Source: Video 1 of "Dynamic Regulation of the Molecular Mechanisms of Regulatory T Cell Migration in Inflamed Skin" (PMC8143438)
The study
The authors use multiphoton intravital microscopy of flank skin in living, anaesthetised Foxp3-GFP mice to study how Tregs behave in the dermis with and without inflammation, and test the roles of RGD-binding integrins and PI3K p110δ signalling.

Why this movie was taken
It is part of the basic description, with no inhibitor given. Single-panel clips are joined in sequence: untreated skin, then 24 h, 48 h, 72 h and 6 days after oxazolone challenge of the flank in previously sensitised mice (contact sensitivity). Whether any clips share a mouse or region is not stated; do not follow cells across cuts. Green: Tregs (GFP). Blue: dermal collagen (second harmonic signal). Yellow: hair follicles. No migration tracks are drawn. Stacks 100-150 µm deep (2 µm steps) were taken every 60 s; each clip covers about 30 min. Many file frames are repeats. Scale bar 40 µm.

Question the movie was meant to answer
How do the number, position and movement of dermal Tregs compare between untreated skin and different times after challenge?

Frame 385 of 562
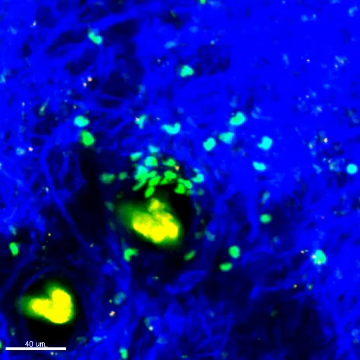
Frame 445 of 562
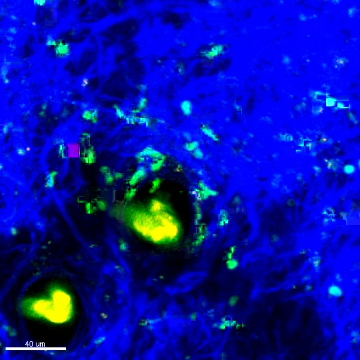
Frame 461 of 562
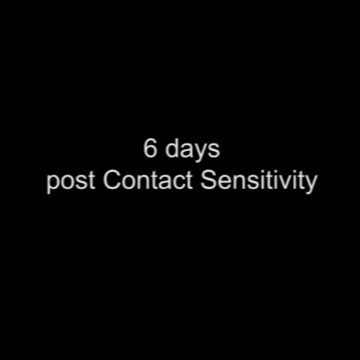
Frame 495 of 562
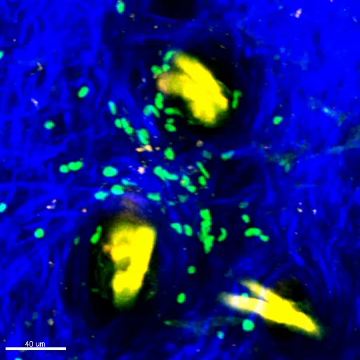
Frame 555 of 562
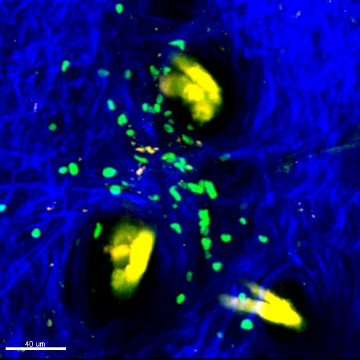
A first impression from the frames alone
One probable Treg orbits a follicle inside its dark sleeve for most of the clip. Frames: an elongated GFP-positive cell lies against the follicle core at 495 and appears further round the sleeve at 500, 514, 527, 541 and 555. Its long axis is roughly parallel to the rim, and it covers about 65 µm in about 30 min without clear reversal. Most neighbours barely travel. Known: adult Tregs can localise to follicles. Inference: the follicle sheath may be a circumferential track that keeps a few Tregs patrolling after most have settled, perhaps within the outer root sheath rather than the dermis. Identity across sampled frames is probable, not certain.

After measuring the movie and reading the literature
One regulatory T cell curves round a follicle
Six days after a skin allergy challenge, one regulatory T cell crawled about a third of the way round a hair follicle in 30 minutes; the paper itself draws this path and says in words that such cells sometimes go all the way round.

Six days after hapten challenge, when most skin Tregs have come to rest, one Treg travels along the side of a hair follicle. The first reader inferred this from sampled stills; the full clip confirms one cell, present in 31 of 31 distinct images (each duplicated), with no competing object within its step length and almost no field drift. It swings through 124 degrees around the follicle core at a nearly constant projected radius of 27-34 µm. Raw path is 88 µm, smoothed path 69 µm and net displacement 53 µm. The reader's estimate of about 65 µm was fair.

Three details need correction. It covers a third of the circumference, so 'orbits' is too strong; I saw no cell complete a circle. It backs up briefly at frames 509-511 and pauses twice. It starts in the collagen-dark sleeve but finishes over faint collagen at its rim.

Its neighbours are quiet: of 39 tracks, median speed is 0.63 µm/min and 13% reach the paper's 2 µm/min motility threshold. A second cell at the same follicle also curves.

Is skirting general? Within 8-25 µm of a core, 28 of 33 other moving tracks run closer to the rim than to the radius. Against a null that forbids entering the core, the pooled bias is modest (60.9 versus 50.4 degrees, p 0.003). It does not reach significance alone at 72 h (p 0.065) or 48 h (p 0.083), and is absent at 25-50 µm (29 of 67). A weak, unexpected bias at 50-120 µm (p 0.04) warns against reading too much into it. My earlier plain test overstated the effect. Independent 48 h control footage shows curved tracks by eye.

The simplest reading is a motile perifollicular Treg passing around an obstacle it does not cross. What steers it is untested. Whether it lies in the dermal sheath or the outer root sheath cannot be decided, since depth is lost and no epithelial or basement-membrane label exists.

The finding is already the authors' own. Their text says Tregs 'sometimes traversed completely around the follicle' and that 70% are immotile at day 6. Figure 1A, Day 6, shows this very field with this very arc, and Supplementary Video 2 tracks the same cell. An earlier study described HSV-specific CD4 T cells that 'completely migrated around the follicular shaft'. What I add is geometry and a weak near-core bias. The observation is real and ordinary; only the compartment question stays open, and this movie cannot answer it.

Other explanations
1) Patrol inside the outer root sheath epithelium. For: SHG-dark zone at frames 495-533. Against: ends over faint collagen; projection, no marker. About 15%; could coexist with an arc.
2) Different cells entering in succession. Against: gapless track in 31 of 31 images, no competitor in reach. Under 3%.
3) Cell well above or below the follicle, arc a coincidence of projection. For: no z information. Against: radius stays 27-34 µm over 124 degrees. About 10%.
4) Drift or frame artefact. Against: drift at most 0.5 px, neighbours stationary. Under 1%.
5) A few Tregs kept patrolling as a special subset. Against: the published day-6 data already contain a motile minority (about 30%), tangential tendency is shared by 28 of 33 other tracks near cores, and one cell cannot define a subset. Under 10%.

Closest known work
PMC8143438 (source, opened): same cell, same track drawn, full circumnavigation stated. Left over: only the arc geometry and a weak near-core tangential bias.

PMC4866325 (opened), the nearest other paper: intravital imaging of HSV-specific CD4 T cells in mouse flank skin, which swarm to one side of follicles 'or they completely migrated around the follicular shaft'. Same behaviour; memory CD4 cells after HSV rather than Tregs after hapten.

PMC7393769 (abstract opening only): T cells use matrix as a scaffold through RGD-binding integrins in inflamed skin; not follicle circling.

PMC9437974 (abstract opening only): human epithelial resident Tregs exist; explants, no imaging of motion.

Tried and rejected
Identity switching (gapless 31-image track), drift (at most 0.5 px) and repeated frames (each image doubled; only unique ones used) were rejected. 'Without clear reversal' rejected: backward step at 509-511. 'Orbit' rejected: 124 degrees. 'Within its dark sleeve for most of the clip' holds until about frame 533, not to the end. My own plain-null tangential test (p 0.0002) was replaced by a core-exclusion null (p 0.003 pooled; 72 h and 48 h not significant alone). A tangential property unique to this cell was rejected: 28 of 33 other near-core tracks share it.

